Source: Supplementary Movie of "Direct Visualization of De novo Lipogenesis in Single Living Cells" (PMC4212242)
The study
The authors use stimulated Raman scattering (SRS) microscopy, a label-free vibrational imaging method, with deuterium-labelled glucose (glucose-d7) to follow what living human cells do with glucose.

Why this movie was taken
It accompanies the first imaging of PANC1 pancreatic cancer cells grown in medium in which 25 mM glucose-d7 replaces normal glucose (10% FBS, 3 days in the matching still images). The movie has no detailed caption; cell line, treatment and channel are inferred from the text citing it. Single panel, one channel, most likely tuned to the C–D bond vibration (about 2120 cm-1). Black-blue-white false colour: brighter means more SRS signal, reporting deuterium from glucose-d7 or molecules made from it, over a possible weak non-specific background. No fluorescent dye is described. 60 frames, 512 x 512 pixels, printed clock 0.00 to 63.72 s, about 1.1 s per frame. 60x water objective; no scale bar.

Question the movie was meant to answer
Where in living cells is the signal found, and does its distribution change over about a minute?

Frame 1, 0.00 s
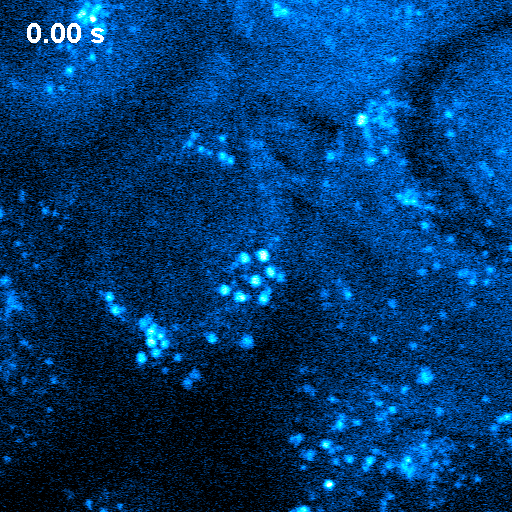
These PANC1 pancreatic cancer cells have probably been converting deuterated glucose into new lipid, and much of the strongest C–D signal is concentrated in small, round cytoplasmic bodies that are most likely lipid droplets. Cancer cells of this kind generally import glucose through GLUT transporters and break it down by glycolysis. Pyruvate made this way can supply acetyl-CoA, which leaves mitochondria as citrate and feeds fatty acid synthesis. The ER esterifies those fatty acids, with glycerol that can also come from glucose, and packs the triglyceride into droplets. Some C–D bonds survive this route, so SRS can see glucose-derived material without a dye, though it cannot name the molecule.

The droplet-like bodies are unevenly distributed: some cells hold tight groups of large, bright ones, others scatter many fainter ones, as expected if cells differ in lipid synthesis or storage. A weaker diffuse signal fills neighbouring cell regions and could come from labelled membranes, protein, glycogen or free glucose, or partly from non-specific background. The darkest areas are probably gaps between cells or places outside the focal plane. Endosomes or lysosomes could account for some puncta. A minute of imaging is too short to show much synthesis, but can reveal whether these bodies are tethered, diffusing or carried by motors.

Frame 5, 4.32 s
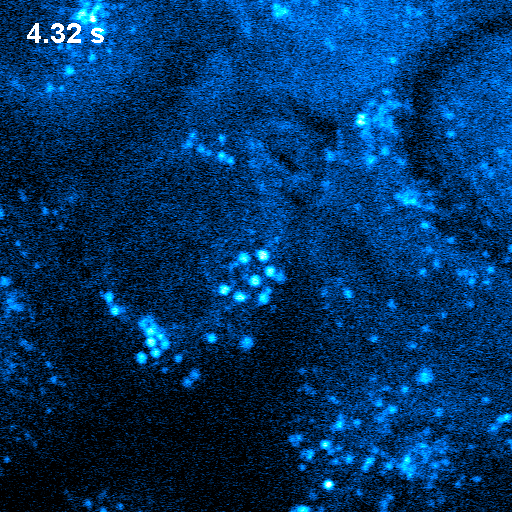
The cells are holding their larger droplet-like bodies almost still over these four seconds. The loose group of about eight bright bodies keeps its spacing, as does the tight cluster beside it and the short chain of smaller ones, with no fusion, splitting or directed run. A micrometre-sized droplet in watery fluid would wander more than its own diameter in this time, so these are probably confined by crowded cytoplasm, the cytoskeleton, or contacts with ER and other organelles. Such confinement would also fit lipid droplets that lie close together without merging, since phospholipid and coat proteins such as perilipins generally keep their surfaces apart.

Some small, faint puncta in the neighbouring cell seem to shift slightly, but not clearly beyond noise and small focus changes, so motor transport is not shown. The diffuse signal stays similarly distributed, which cannot separate fixed macromolecules from freely diffusing small molecules at steady concentration.

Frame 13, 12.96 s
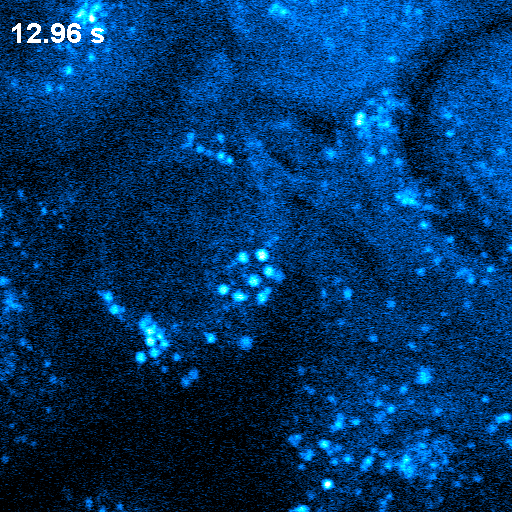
The cells still keep their larger glucose-derived stores in place, now for about 13 seconds, while a few small bodies begin to shift on their own. The large droplet-like bodies hold the same neighbours and similar brightness, and most small puncta can be matched one to one. Most share one slight displacement across cells, which is drift rather than transport. The exceptions are local: in the far-left cell one faint punctum moves about half a large droplet's width until it lies against a neighbour, and in the cytoplasm bordering the dark gap another shifts by about a third of a width. In other cells, kinesin or dynein carries cargo at roughly 0.5-1 µm/s, so a sustained run would cover several micrometres in this interval; none is evident. Most small bodies therefore seem tethered or caged too, though some cages must be loose.

The chain, the cluster and the loose group lie around a broad, dim, rounded region that is probably the nucleus, since it has a faint brighter rim and a few rounder patches inside that could be nucleoli. It is about 16 large-body widths across, so a nucleus of typical size would make those bodies about a micrometre wide. Droplets would be excluded from it and held in the surrounding ER-rich cytoplasm, but there is no nuclear marker to prove it. Steady droplet brightness fits lipid synthesis and breakdown being much slower than this interval.

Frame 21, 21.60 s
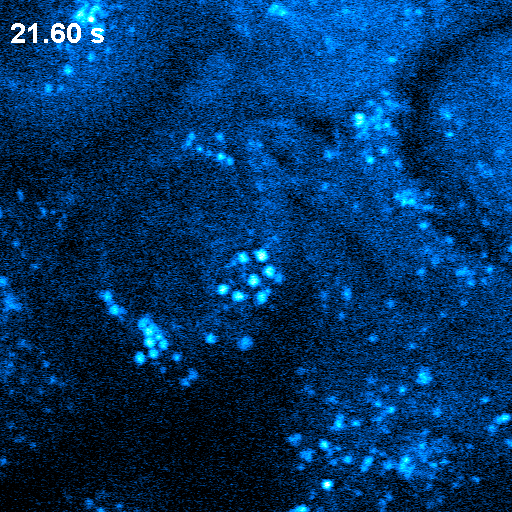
The PANC1 cells continue to hold their large droplet-like stores in place, and the longer record strengthens the case for confinement. A freely diffusing droplet wanders further as time passes, whereas the loose group, tight cluster and chain show no growing spread of positions after 21 seconds. The cytoskeletal mesh or organelle contacts are probably still acting as a cage, and the droplets have not visibly fused or exchanged enough lipid to change size.

Smaller bodies are held less firmly. One faint punctum in the cytoplasm beside the loose group moves about two-thirds of a large droplet's width toward a small group of puncta, mostly in about four seconds from 13 s, then stops, while the brighter punctum near it stays put. That local difference cannot be drift of the whole field. Slow start, quick step and halt look less like even jostling than like a brief pull or an escape from one cage into the next, though if the large droplets are about a micrometre wide it travels only near 0.15 µm/s, slower than a typical free motor run. In the far-left cell, the two puncta that came together stay side by side and remain separate, so contact there has not led to fusion.

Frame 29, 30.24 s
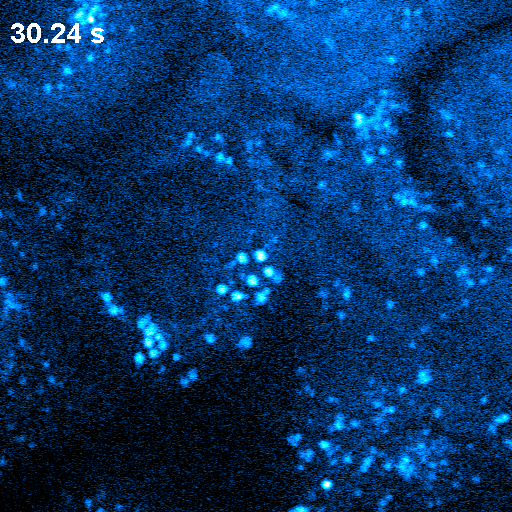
The large glucose-derived stores are still locked in place at 30 seconds, while a few small bodies in the neighbouring cell creep independently. One faint punctum below the densest group in that cell, nearly still until about 25 s, then moves steadily toward the droplet-laden cell by roughly 0.4 of a large droplet's width. Another, deeper in the cytoplasm, edges the opposite way by about a fifth of a width, undoing part of the shift it made over the previous nine seconds. Their opposite directions rule out stage drift or bulk cytoplasmic flow as the whole cause. The reversal of the second body fits jostling within a loose cage, by thermal motion and by motor activity on surrounding structures; the first has not reversed, so a slow pull is also possible. Neither moves fast or far enough for a free motor run.

The punctum that stepped quickly beside the loose group now holds its new place, as a body caught again by a tether or cage would.

The cells keep their outlines and the dark gap between neighbours, with no visible blebbing or retraction. Repeated laser scanning therefore has not caused obvious damage so far, although the stillness alone cannot prove the cells are healthy.

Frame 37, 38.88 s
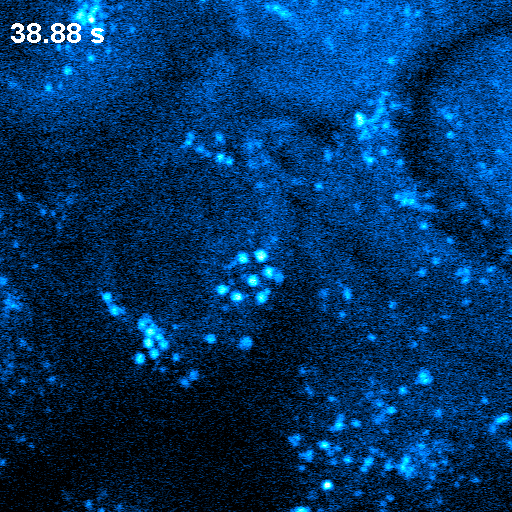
The cell beside the dark gap is rearranging its small bodies, most clearly within its densest group, while the large stores in the loose group, tight cluster and chain stay caged. Inner members of the densest group draw into a continuous strand that runs from its brightest pair to its outer edge, clear by about 37 s. Droplets or vesicles held on a shared filament or ER tubule could line up like this; in starved Vero cells, lipid droplets form rows along detyrosinated microtubules (PMC4446796), but no filament is visible here.

Near this cell's edge, one body in a close pair swings under its partner from about 34 s, moving roughly 0.6 of a large droplet's width. The two can still be told apart, so this is not fusion. They may be pivoting around a shared tether, or one may be moving in a loose cage or changing depth.

The small body below the densest group keeps its heading for another fifth to quarter of a width, whereas the one that had edged the opposite way has almost stopped. The persistence of the first fits slow local cytoskeletal flow or intermittent motor pulling against tethers better than simple caging, but one track cannot exclude chance. Its creep is far below a free motor run.

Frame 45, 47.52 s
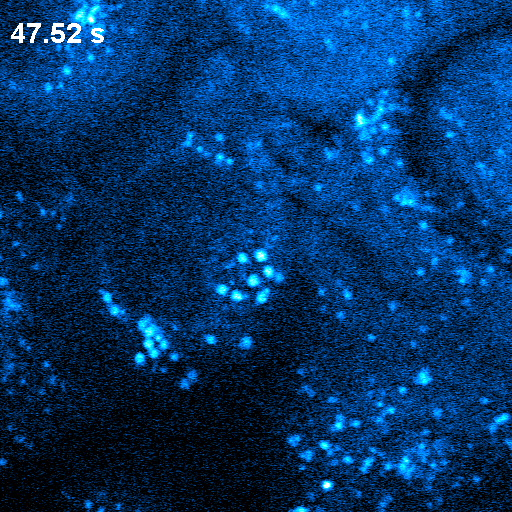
The cells still cage their large droplet-like stores at 47 seconds, but the densest group in the neighbouring cell keeps reorganising. The loose group, tight cluster and chain keep their arrangement, with no fusion or clear change in size. In the densest group the upper member of the brightest pair slides about a third of a large droplet's width toward its partner, so the two nearly run together, while the strand beside them holds.

In the cytoplasm beside the loose group, two faint puncta edge toward it by about a fifth to a third of a large droplet's width, while a brighter punctum between them stays put. The movement is therefore local, but too small to separate from caged jostling or a slight change in depth. No body breaks into a run, so the case for intermittent motor pulling, which I raised at 39 seconds, gets no stronger.

In Vero cells loaded with fatty acid, droplets are also mostly static, with only about 5% making fast directed movements in a minute; withdrawing fatty acid raises this to 15-20%, even when glucose is present, and removing glucose too lets AMPK spread them farther along microtubules toward mitochondria (PMC4446796). The stillness here would fit cells that are storing rather than drawing on lipid, though without a starved comparison this remains a guess.

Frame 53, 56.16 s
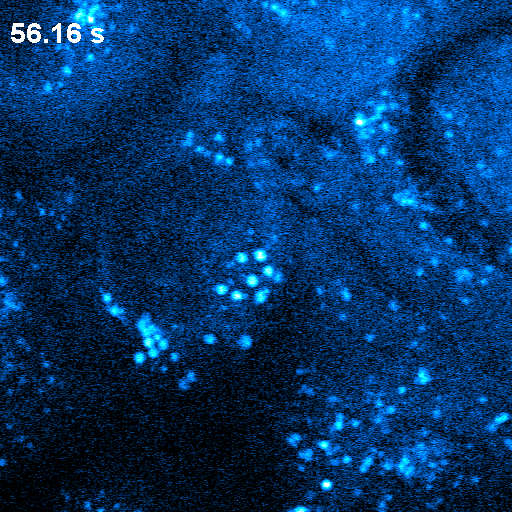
The PANC1 cells still keep most of their glucose-derived stores in place at 56 seconds, but two crowded groups are now changing shape. In the tight cluster, one of the two brightest bodies fades into its upper neighbours from about 50 s, whereas the rest hold their brightness. In the densest group of the neighbouring cell, the two brightest bodies become one brighter spot, and a node in the strand beside them brightens. The total signal of the tight cluster stays almost constant, so lipid is not being consumed; bodies are probably sliding over one another or changing depth. Fusion is possible but cannot be told from overlap in one focal plane. The loose group and chain hold their arrangement.

In the cytoplasm beside the loose group, one faint punctum creeps away from it by about a quarter of a large droplet's width, mostly in the last few seconds. A brighter punctum just above stays put, so this is not field drift. Since the previous interval's small steps here were toward the group, opposing movements shift the balance back toward caged jostling and away from the steady local flow I raised at 39 seconds. Intermittent motor pulling remains possible, but no body makes a sustained run.

The diffuse signal also keeps its pattern. That fits labelled membranes or macromolecules, but a freely diffusing pool at steady concentration would look the same.

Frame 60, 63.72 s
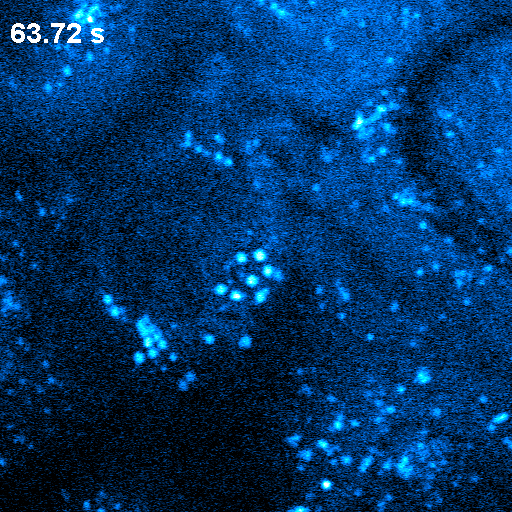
The PANC1 cells end the minute with most of their glucose-derived stores where they began. The loose group and chain keep their arrangement without fusing or visibly growing, so turnover and redistribution of this material must mostly take longer than a minute. In the tight cluster, the body that began to fade at about 50 s has now blended into its neighbours, although the cluster as a whole keeps its signal; overlap or a shift in depth explains this better than loss of lipid.

Small bodies still shift locally. In the cytoplasm bordering the dark gap, one punctum moves about 0.4 of a large droplet's width while its close neighbour stays fixed, so this is not field drift. It returns almost to where it was at the start, having been displaced for some 40 seconds, which is what a body held in a loose cage or on a tether would do. At the edge of the densest group, a faint body moves about half a width along the gap and brightens, probably by coming into the focal plane, since synthesis would be far too slow.

Stillness says little about identity. Endosomes and lysosomes can run fast, but perinuclear ones are often held by ER contacts (PMC8316374), so lipid droplets remain the likeliest larger bodies on grounds of shape, size and brightness rather than motion.

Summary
PANC1 cells have probably converted deuterated glucose through glycolysis, citrate and acetyl-CoA into fatty acids, and stored them as triglyceride in lipid droplets. This route is known from other work; the movie shows where C–D signal has accumulated, most strongly in small round cytoplasmic bodies, with weaker diffuse signal around them. The largest lie around a dim, rimmed, rounded region that is probably a nucleus.

From 0 to 63.72 s, the loose group and chain of larger bodies keep their arrangement apart from a shared drift of about a quarter of a large body's width. They are probably caged by crowded cytoplasm, cytoskeleton or organelle contacts. The tight cluster holds too, except that one bright body blends into its neighbours from about 50 s without loss of the cluster's total signal. Smaller bodies are held less firmly. One beside the loose group moves about one large-body width by about 20 s, with its fastest step at 13–17 s, then stays. Another stays nearly still until about 25 s, then creeps in one general direction by about 0.8 of a width. A third shifts early and returns in the last seconds. The densest group in the neighbouring cell changes most: its members line up into a strand, and its two brightest bodies become one unresolved spot by about 52 s. No sustained motor-like run appears, and the cells show no obvious laser damage. Turnover and long-range redistribution of most stores therefore probably take longer than a minute.

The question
The movie answers this partly. The strongest signal lies in discrete cytoplasmic bodies, most likely lipid droplets, with weaker diffuse signal through other cell regions; the 0.00 s frame already shows this. The overall distribution is essentially unchanged over a minute, as the 0.00, 30.24 and 63.72 s frames show most clearly: half of the roughly 190 bodies that can be followed end within about 0.15 of a large-body width of where drift alone would put them. The changes are local: compare 0.00 with 21.60 s for the small body beside the loose group, 21.60 with 63.72 s for the creeping one, and 30.24 with 56.16 s for the densest group. The movie cannot establish that the bodies are lipid, that all the signal comes from deuterium, or what the diffuse signal contains. An off-resonance image, cells in normal glucose, and a droplet marker would be needed.

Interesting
1. Most larger bodies stay close together without merging around the probable nucleus, yet one in the tight cluster and a bright pair in the densest group blend together after about 43–50 s. Coat proteins and ER tethers could keep most apart. The blending is clear, but overlap in depth, sliding and true fusion look alike in one plane. Fast image stacks with perilipin, ER and nuclear markers, with and without perilipin depletion, would separate them.

2. Some small bodies move slowly in different directions while near neighbours stay put, with a quick step and halt in one, steady creep in another, and a return in a third; one group lines up into a strand. Tethered motor pulling, local cytoskeletal flow or loose caging could do this. I am fairly sure of the local movement, but not its cause; depth changes may contribute. In fatty-acid-loaded Vero cells, about 5% of droplets make fast directed movements in a minute, rising to 15–20% after fatty-acid withdrawal (PMC4446796), so the low mobility here may reflect well-stocked cells. Faster three-dimensional tracking with nocodazole, latrunculin or ATP depletion, and a fatty-acid-starved comparison, would test these ideas.

3. Some cell regions hold few large bodies, others many small ones. Cells may differ in lipid synthesis or droplet growth, or small puncta may be endosomes or lysosomes. The difference is clear, but depth and uncertain cell borders limit interpretation. Whole-cell stacks with droplet and lysosome markers, plus FASN or DGAT inhibitors, would test this.

